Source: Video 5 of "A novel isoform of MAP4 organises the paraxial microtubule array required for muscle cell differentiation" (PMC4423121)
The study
The authors use C2C12 cells, a mouse myoblast line, to examine how microtubules are arranged, grow and move before and during muscle differentiation, and what motor proteins and microtubule-associated proteins contribute.

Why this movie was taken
It belongs to a set of live recordings of microtubule motility in cells at different stages or with a motor depleted. This is an undifferentiated myoblast treated with shRNA against kinesin heavy chain (Kif5b, kinesin-1). It expresses paGFP-Tubulin, a tubulin that becomes fluorescent only where it is photoactivated with violet (406 nm) light. Bar-shaped regions were activated across the microtubules, chosen using mCherry-Tubulin as a marker. Single greyscale panel, apparently the paGFP channel; deconvolved fluorescence images at 37 °C. The printed clock runs from -4.57 s to 180.74 s over 72 frames, on average about 2.6 s apart; negative times are presumably before activation. Scale bar 10 µm.

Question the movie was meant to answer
What happens to the position, shape and brightness of the marked microtubule segments over time after activation in a cell treated to deplete Kif5b?

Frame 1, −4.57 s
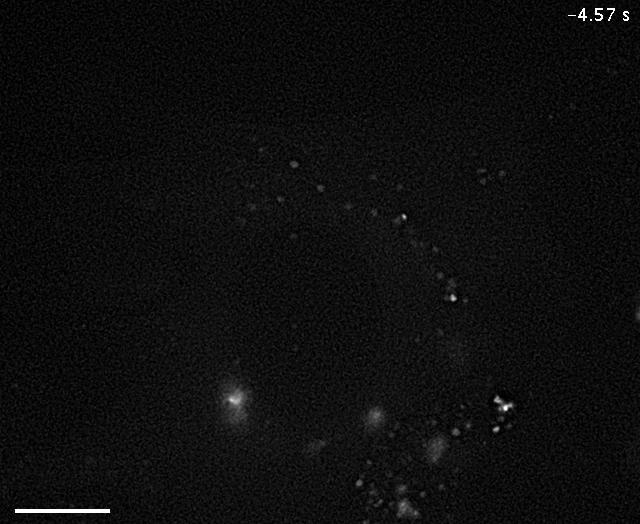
This undifferentiated myoblast keeps its shape and directs organelle traffic with microtubules, hollow polymers of αβ-tubulin that grow and shrink mainly at their plus ends while exchanging subunits with a soluble pool. Kinesin-1, whose heavy chain here is Kif5b, walks toward plus ends carrying cargo. In other cell types it can also slide one microtubule along another, through a second microtubule-binding site in its tail. Marking a bar of paGFP-tubulin across the array separates these behaviours: transported polymer would carry its mark out of the bar, whereas depolymerisation would erase the mark in place, and growth alone would not move it. With Kif5b targeted by shRNA, the test is whether marked segments still leave the bar; any remaining movement could reflect other motors or incomplete knockdown.

The cell is now in its pre-activation state. Its paGFP-tubulin is still dark, so no filament or bar is visible even though the microtubule network should be present. The scattered puncta are probably autofluorescent lysosomes or other vesicles rather than tubulin. Several lie in an arc bordering a dark area roughly 20 µm across, which may be the nucleus. These spots and the hazier patches below them are background that must not be counted later as marked microtubules.

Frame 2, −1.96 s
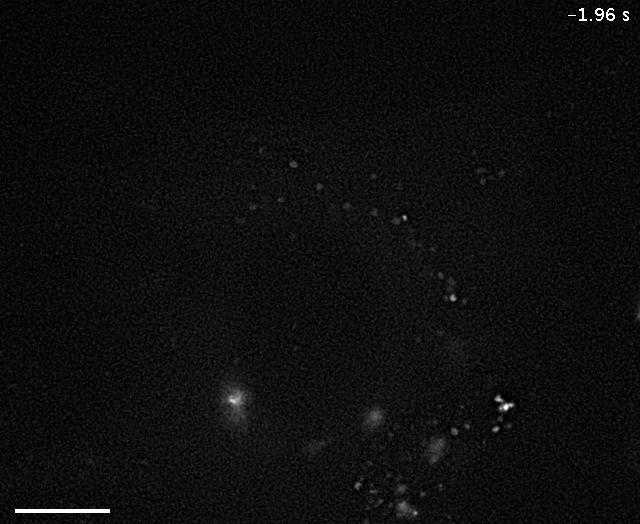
The myoblast did not visibly change over these 2.6 s: its paGFP-tubulin is still dark, with no filament or bar, as expected if the violet pulse has not yet been given. The larger puncta, probably vesicles, hold their places along the arc and in the clusters to within a few tenths of a micrometre. In other cells, motor-driven organelles often run at around 1 µm/s, so a sustained run would have carried one a couple of micrometres. The brighter puncta were therefore paused, tethered or only jiggling. That says little about Kif5b loss, because many vesicles pause even in untreated cells and the interval is short.

The steady pattern also shows that the cell is not drifting or contracting appreciably at this point. It gives a fixed reference against which later displacement of marked microtubules can be judged.

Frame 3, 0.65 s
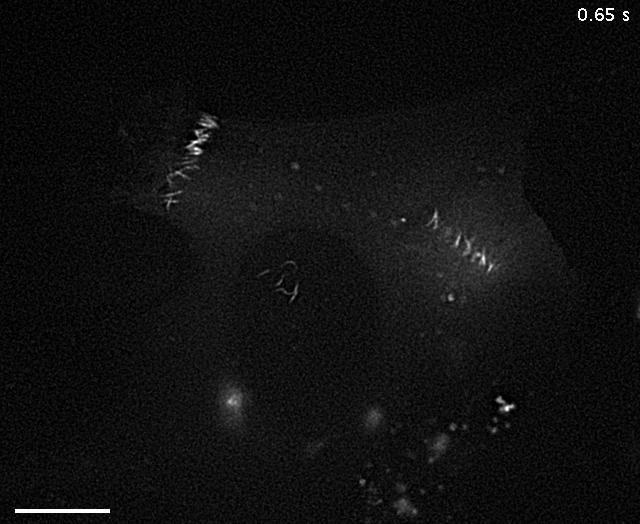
The violet pulse has now converted the paGFP-tubulin, exposing short stretches of the myoblast's existing microtubule array. Rows of segments about 2 µm long appear near the left end of the cell and on its right side, and a smaller group of curled filaments lies over the central dark area. Segment length mostly reflects the width of the activated bar, so these are pieces of longer polymers whose unactivated parts remain dark. Many cross or converge, as in a loosely ordered interphase network.

Unpolymerised tubulin was converted too: a faint haze, strongest around the right-hand bar, now extends through the cytoplasm and reveals the cell's edges. Such rapid spread fits freely diffusing dimers. The haze stays weaker over the central area, which supports its being the nucleus; the curled microtubules there probably pass above or below it. The segments still form compact rows, setting the starting positions for judging transport, bending or loss without Kif5b.

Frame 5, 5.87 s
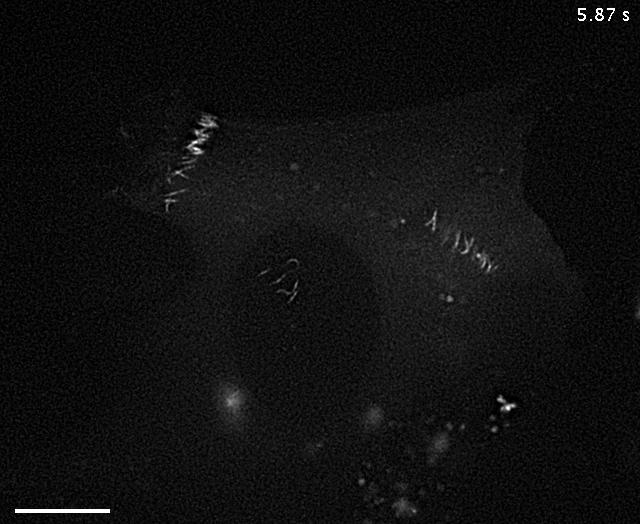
The soluble tubulin pool is mixing through the cytoplasm while the marked polymer stays put. Free dimers leave the right-hand bar, so the glow around it drops by about 40% within 5 s. A shallow peak remains, so mixing is not complete, but this fast levelling fits diffusion at several µm²/s as measured for tubulin in other cells. The haze now outlines a darker oval about 16 µm wide, strengthening the nucleus reading, since tubulin dimers are normally kept out of it.

The microtubule segments remain in their compact rows, with no run out of a bar. They shift only locally: the forked pair at the inner end of the right-hand bar stays within about 0.2 µm, its neighbours in the middle of the bar tilt and cross differently, the lowest left-hand segments change how they cross, and the curled ones over the nucleus reshape slightly. Bending or short slides could explain this. Faint streaks beyond the left bar, toward the cell's edge, may be plus ends adding activated dimers. The interval is too short to judge the effect of Kif5b depletion.

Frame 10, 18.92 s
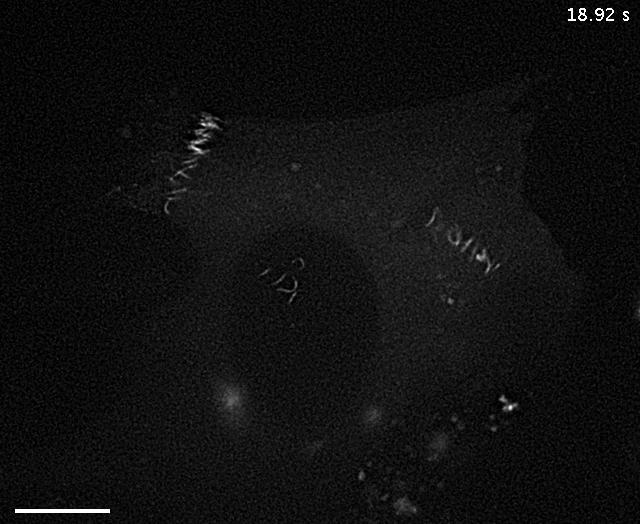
The myoblast's marked microtubules are being bent and jostled, but still not carried out of their bars. In the right-hand bar, two neighbouring segments curve into a U and then an almost closed loop, while the outermost segments splay into a Y. At the lower end of the left bar, crossed segments give way to a hook by about 16 s. The curled group over the nucleus only reshapes slightly. Dynein, residual kinesin, actomyosin or growth against obstacles could supply such forces.

The forked pair at the inner end of the right bar becomes a single curved segment by about 11 s, without a displaced partner nearby. Depolymerisation could erase a 2 µm mark this quickly, although overlap or a shift out of focus is possible.

Most segments keep their brightness, so the marked polymer is largely stable over these 13 s. Sliding at about 10 µm/min, seen in some other cells, would have moved a segment about 2 µm; slower transport remains untested, and without an untreated cell, the stillness cannot be assigned to Kif5b loss.

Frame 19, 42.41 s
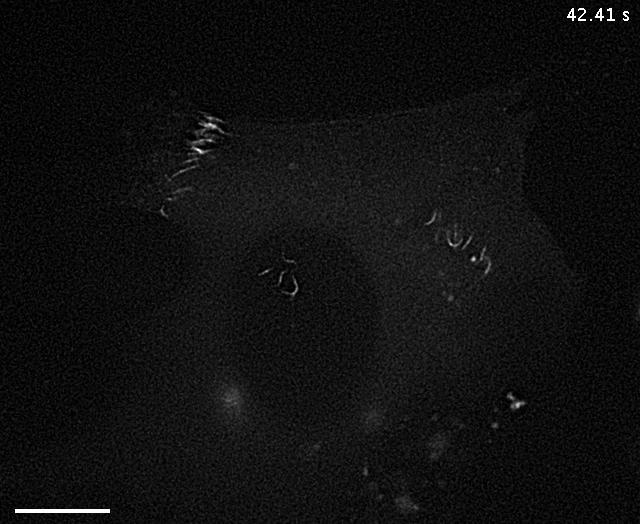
The marked polymer stays anchored near its starting rows while local forces bend it and a few pieces disappear. In the right-hand bar, the near-closed loop opens back into a U, so that curvature was reversible bending. The outer arm of the Y is gone by about 27 s with no matching segment displaced nearby, most simply explained by depolymerisation, though a focus shift or overlap remains possible.

Over the nucleus, the angular group rounds into a deeper curve and loses its lowest tail, while the upper hook flattens and shortens. In the left bar, crossed segments align into streaks about 3 µm long, which could be short slides or just two marks overlapping end to end.

Most segments have moved less than about 1 µm since activation, though steady sliding at even 3 µm/min would have carried them about 2 µm. Meanwhile the bright vesicle cluster shifts nearly 1 µm, so the cytoplasm is not immobile. Background puncta also fade, so bleaching may contribute to dimming marks.

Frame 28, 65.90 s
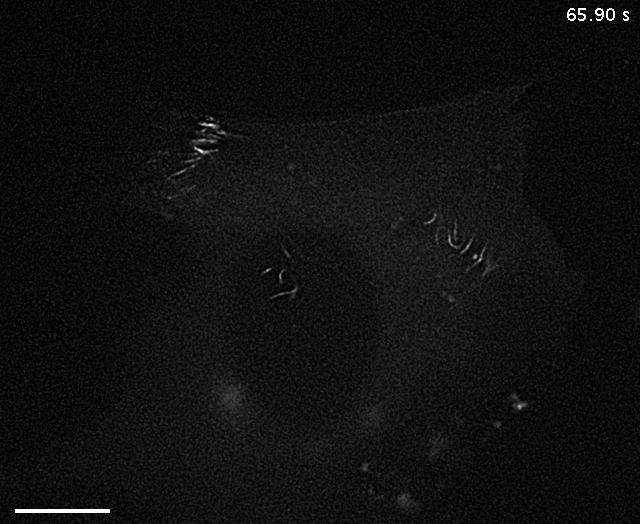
The myoblast's microtubules keep flexing locally, and one now starts to slide out of the left bar. A faint streak emerges from that bar's inner side and its tip advances more than 1 µm toward the cell interior, at roughly 3 µm/min. Residual kinesin-1, dynein or another motor could drive this; plus-end growth with activated dimers could also extend a streak, so its trailing end needs watching. The bar's other segments mostly hold their places, so the movement is selective rather than a shift of the whole array.

Over the nucleus, the deep curve opens between about 48 and 58 s into a nearly straight piece whose free end moves out by roughly 1 to 1.5 µm, beside a short hook that was already separate. Elastic unbending, a short slide or two overlapping filaments coming apart would explain this. The upper hook also straightens, showing that its bend was not permanent.

In the right bar, the U stays put while the outermost curved segment gives way to a splayed pair. The left bar's lowest hook dims strongly after about 55 s but leaves a faint trace in place, so bleaching, tilt or defocus is at least as likely as depolymerisation. About 65 s after activation, most other marks remain within roughly 1 µm of their rows, limiting their average net sliding to about 1 µm/min.

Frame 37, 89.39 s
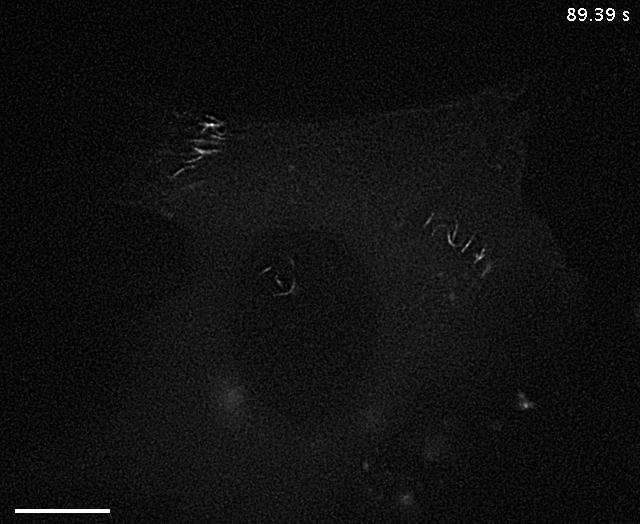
A few of the myoblast's microtubules are being transported while most keep buckling and relaxing in place. The lowest oblique segment of the left bar slides about 1 µm toward the cell interior, at roughly 2.5 µm/min, with both ends advancing. That favours motor-driven sliding over growth, though the filament's polarity, and so the motor, is unknown. In the right bar, a short faint piece comes away from the inner face by about 71 s, has moved about 2 µm by 79 s, pauses and is lost by about 89 s. Severing followed by transport could do this, as could a filament sliding partly out of focus.

Over the nucleus, the nearly straight lower segment bends upward again while the upper piece bows outward, so by about 79 s the two outline an open arc; this re-bending favours flexing over steady sliding there. The short hook between them persists, dimming and straightening.

The right bar's innermost hook straightens by about 82 s while the neighbouring U barely moves, so forces act on individual filaments rather than dragging the whole row. Meanwhile the vesicle cluster shifts another 0.6 µm or so. Most other surviving marks are within about 1 µm of their starting rows, lowering the limit on their average net sliding to about 0.7 µm/min.

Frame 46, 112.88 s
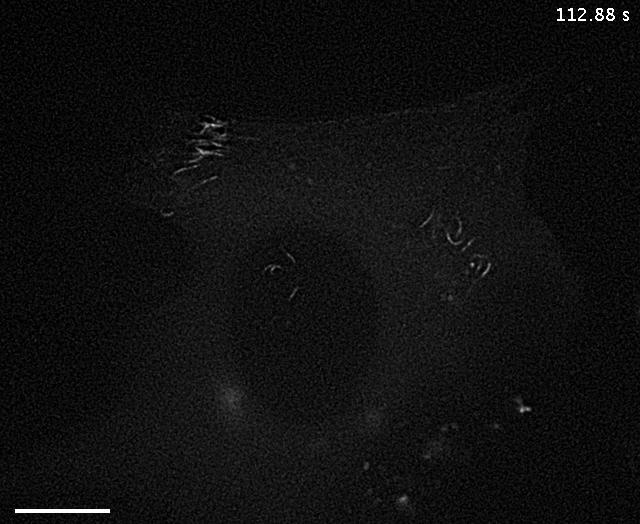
The left bar's lowest oblique segment keeps sliding inward, gaining a further 1 to 1.5 µm, while most marked polymer stays near its bars. It now lies more than 3 µm from where it was marked, and its neighbour has barely moved, so the transport is selective. The streak on that bar's inner side has also advanced: by about 108 s its tip lies about 3 µm from the bar's edge.

Between about 100 and 105 s both sharpen abruptly and the small hook near the cell margin brightens again, just as many vesicles become crisp. A focus shift explains this better than new assembly, so the hook's earlier dimming was largely not depolymerisation. During that shift an overlapping filament could have been mistaken for the sliding segment, but its course is continuous before and after.

Over the nucleus, the open arc gives way to a curled upper hook, a slanting piece and a short, straight lower segment; bending, tilt, separation of overlapping microtubules and the same focus shift could each contribute.

In the right bar, the outer crossed segments now form a nearly closed curl around a bright spot. That spot was absent before activation, so it is probably a steep microtubule seen nearly end-on rather than an autofluorescent vesicle. The U persists. Most other traceable marks remain within about 1 µm of their rows, limiting their average net sliding to roughly 0.5 µm/min.

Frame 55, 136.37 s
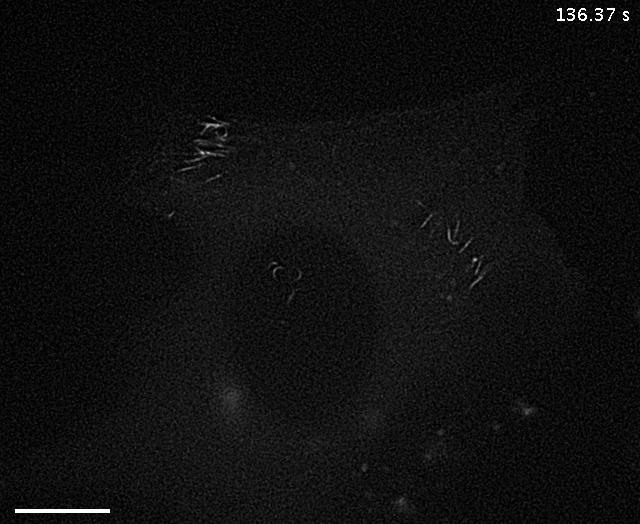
The myoblast's marked microtubules are mostly unbending in place, although a few are still sliding. In the right bar, the outer curl flattens gradually, then opens into straight, slanted pieces by about 131 s, and the U narrows toward a V. The segment between them barely moves, so bending forces are being released filament by filament. As the curl opens, its outermost piece shifts roughly 1 to 1.5 µm along its own axis, mainly after 128 s. Elastic recoil or a motor-driven slide could do this, as could a different overlapping segment coming into view.

In the left bar, the oblique segment and the faint inner streak each creep about 0.5 µm farther inward, now near 1.3 µm/min. The streak's trailing end moves up as well, which favours sliding over plus-end growth. Slower movement could mean fewer engaged motors or more crosslinks.

Over the nucleus, the slanting piece rounds into an arc facing the upper hook while the lower segment stays put, so curvature is also being generated. A focus change probably affects the latest frames: vesicles blur as a faint piece appears beyond the right bar's inner end. Most other marks still hold near their rows, so transport remains selective after about 136 s.

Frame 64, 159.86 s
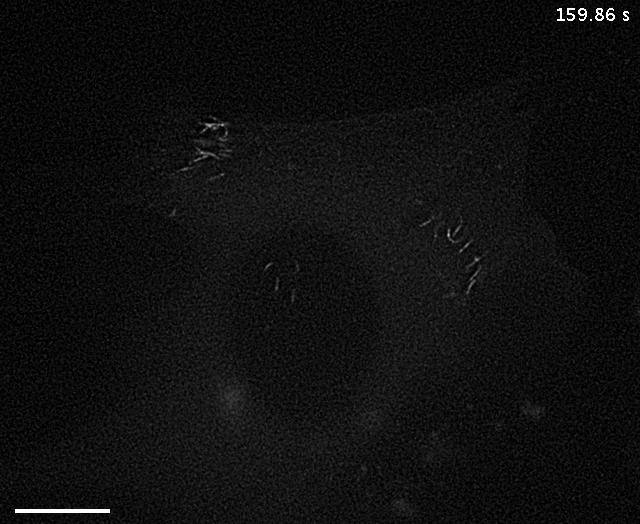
The marked microtubules are still being flexed and relaxed in place, while transport in the left bar stalls. Its oblique segment gains only about 0.2 µm and stops by about 150 s, still bright and straight, so it has been held rather than lost; a crosslink, an obstacle or motor detachment could do this.

The possible slide of the right bar's outermost piece did not continue. That piece bends, straightens and steepens but shifts well under 1 µm overall, which fits a brief elastic recoil or an overlapping filament better than processive transport. Beside it, the U closes into a narrow loop by about 144 s, looks like an inverted hook around 147 to 152 s, then is a U again by about 155 s. A reversal within about 10 s suggests fluctuating forces on a held filament, although two crossing filaments could give the same look.

Over the nucleus, a short straight piece appears below the upper hook by about 144 s, probably as the hook's lower part unbends, while the facing arc fades. Vesicles also dim, so bleaching or focus may explain this as well as depolymerisation. Apart from the marks that slid earlier, most traceable ones lie within about 1 µm of their rows, limiting their average net sliding to roughly 0.4 µm/min.

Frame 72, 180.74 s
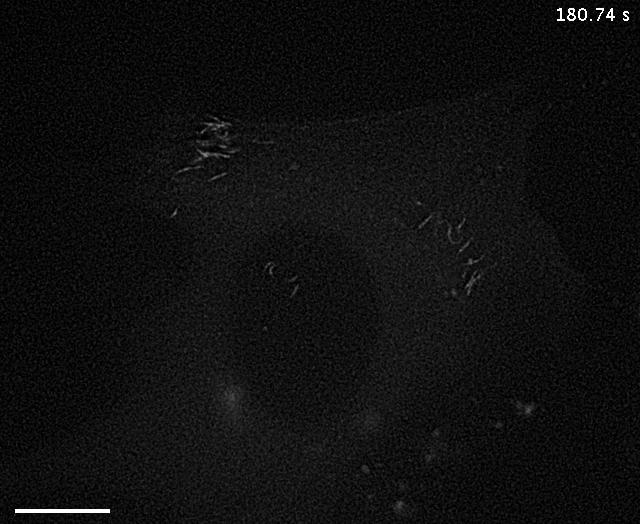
Most marked microtubules are still held near their rows three minutes after activation, although a minority have been carried out of the left bar. The faint streak on that bar's inner side, which had dimmed, becomes clear again by about 176 to 178 s, with its tip roughly 0.7 µm farther inward than at about 140 s. It now lies clear of the bar, about 5 µm from the bar's middle, after advancing some 4 µm in a little over two minutes. Because both its ends have moved, sliding explains it better than a plus end built from activated dimers. The oblique segment stays where it stopped. Selected filaments can therefore still be moved in a Kif5b-targeted cell, by residual kinesin-1 or by another motor such as dynein.

In the right bar, the U narrows to a V by about 170 s; its arms look separate at about 176 s but are joined again in a dimmer U at 178 s, as vesicles sharpen. One held filament and two crossing ones both remain possible. The outermost marks also splay into a pair. Over the nucleus, the straight piece below the hook is lost as the hook curls, perhaps through re-bending.

Most other traceable marks have averaged under about 0.3 µm/min of net sliding. The cell can thus keep flexing microtubules with only selective transport, but attributing this to Kif5b requires controls.

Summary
Microtubules in this myoblast carry traffic and bear force while exchanging tubulin with a soluble pool. Before activation (to −1.96 s) the paGFP-tubulin was dark. By 0.65 s the violet pulse had marked segments about 2 µm long in two bars and over the probable nucleus, along with free dimers, which spread through the cytoplasm within seconds. For three minutes individual segments curved, closed into loops and straightened while their neighbours stayed still. The outer part of the right bar formed a curl at 112.88 s and opened into slanted pieces by about 131 s. Some marks faded, through depolymerisation, bleaching or focus shifts.

Most marks stayed near their rows, but a few were transported. The left bar's lowest oblique segment slid inward by about 4 µm, fastest (roughly 3 µm/min) between about 70 and 113 s, and stopped by about 150 s. A faint streak left the same bar's inner side from about 40 s and advanced about 4 µm by 180.74 s. A short piece left the right bar at about 66 to 79 s, moving about 2 µm before it was lost. Both ends of the two left-bar marks advanced, which favours sliding over plus-end growth.

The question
Most marked segments kept their position within about 1 µm, changed shape repeatedly and dimmed gradually. A minority were displaced: the two left-bar marks, the short right-bar piece and, by about 2 µm, the right bar's outermost marks. Detected filament signal fell to about a third in both bars and about 15% over the nucleus by 178 s, but vesicles and haze dimmed too, so loss of polymer and bleaching cannot be separated.

In the study's recording of an untreated myoblast, rows disperse sooner: about 60 s after activation roughly 11 to 30% of the detected marked signal lay more than 1 µm from its starting marks, against 0 to 6% here. Later the ranges overlap as marks fade. This fits a role for Kif5b in moving microtubules, as kinesin-1 does in Drosophila cells (PMC8896832), but one cell per condition and no measure of knockdown in the movie cannot establish it.

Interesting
1. Two left-bar segments slide inward, roughly along their own axes, while an adjacent oblique segment stays put. Dynein, residual Kif5b or another kinesin could move selected microtubules; cortical dynein slides microtubules in Drosophila neurons (PMC4739764). Fairly sure of the movement, though a focus shift near 102 s interrupts it; unsure of the motor. Test: faster volumetric imaging with combined dynein and Kif5b depletion, and knockdown rescue.

2. Bending is local and often reversible, even with Kif5b targeted. Neighbours behave independently, suggesting forces act on single filaments held by crosslinks. Sure of the bending, unsure of its source, which could be dynein, actomyosin or polymerisation. Test: measure curvature fluctuations after inhibiting each, alongside control-shRNA cells.

3. The bright vesicle cluster on the right side creeps outward by about 2 µm in just over two minutes before it blurs, while the hazy patch across the cell moves less than 0.5 µm. This could be slow transport or local cytoplasmic flow; without Kif5b, outward runs might be slowed. Low confidence, as the vesicles are unidentified and their motion was not compared with a control. Test: label lysosomes and actin, and compare their motion with and without Kif5b.

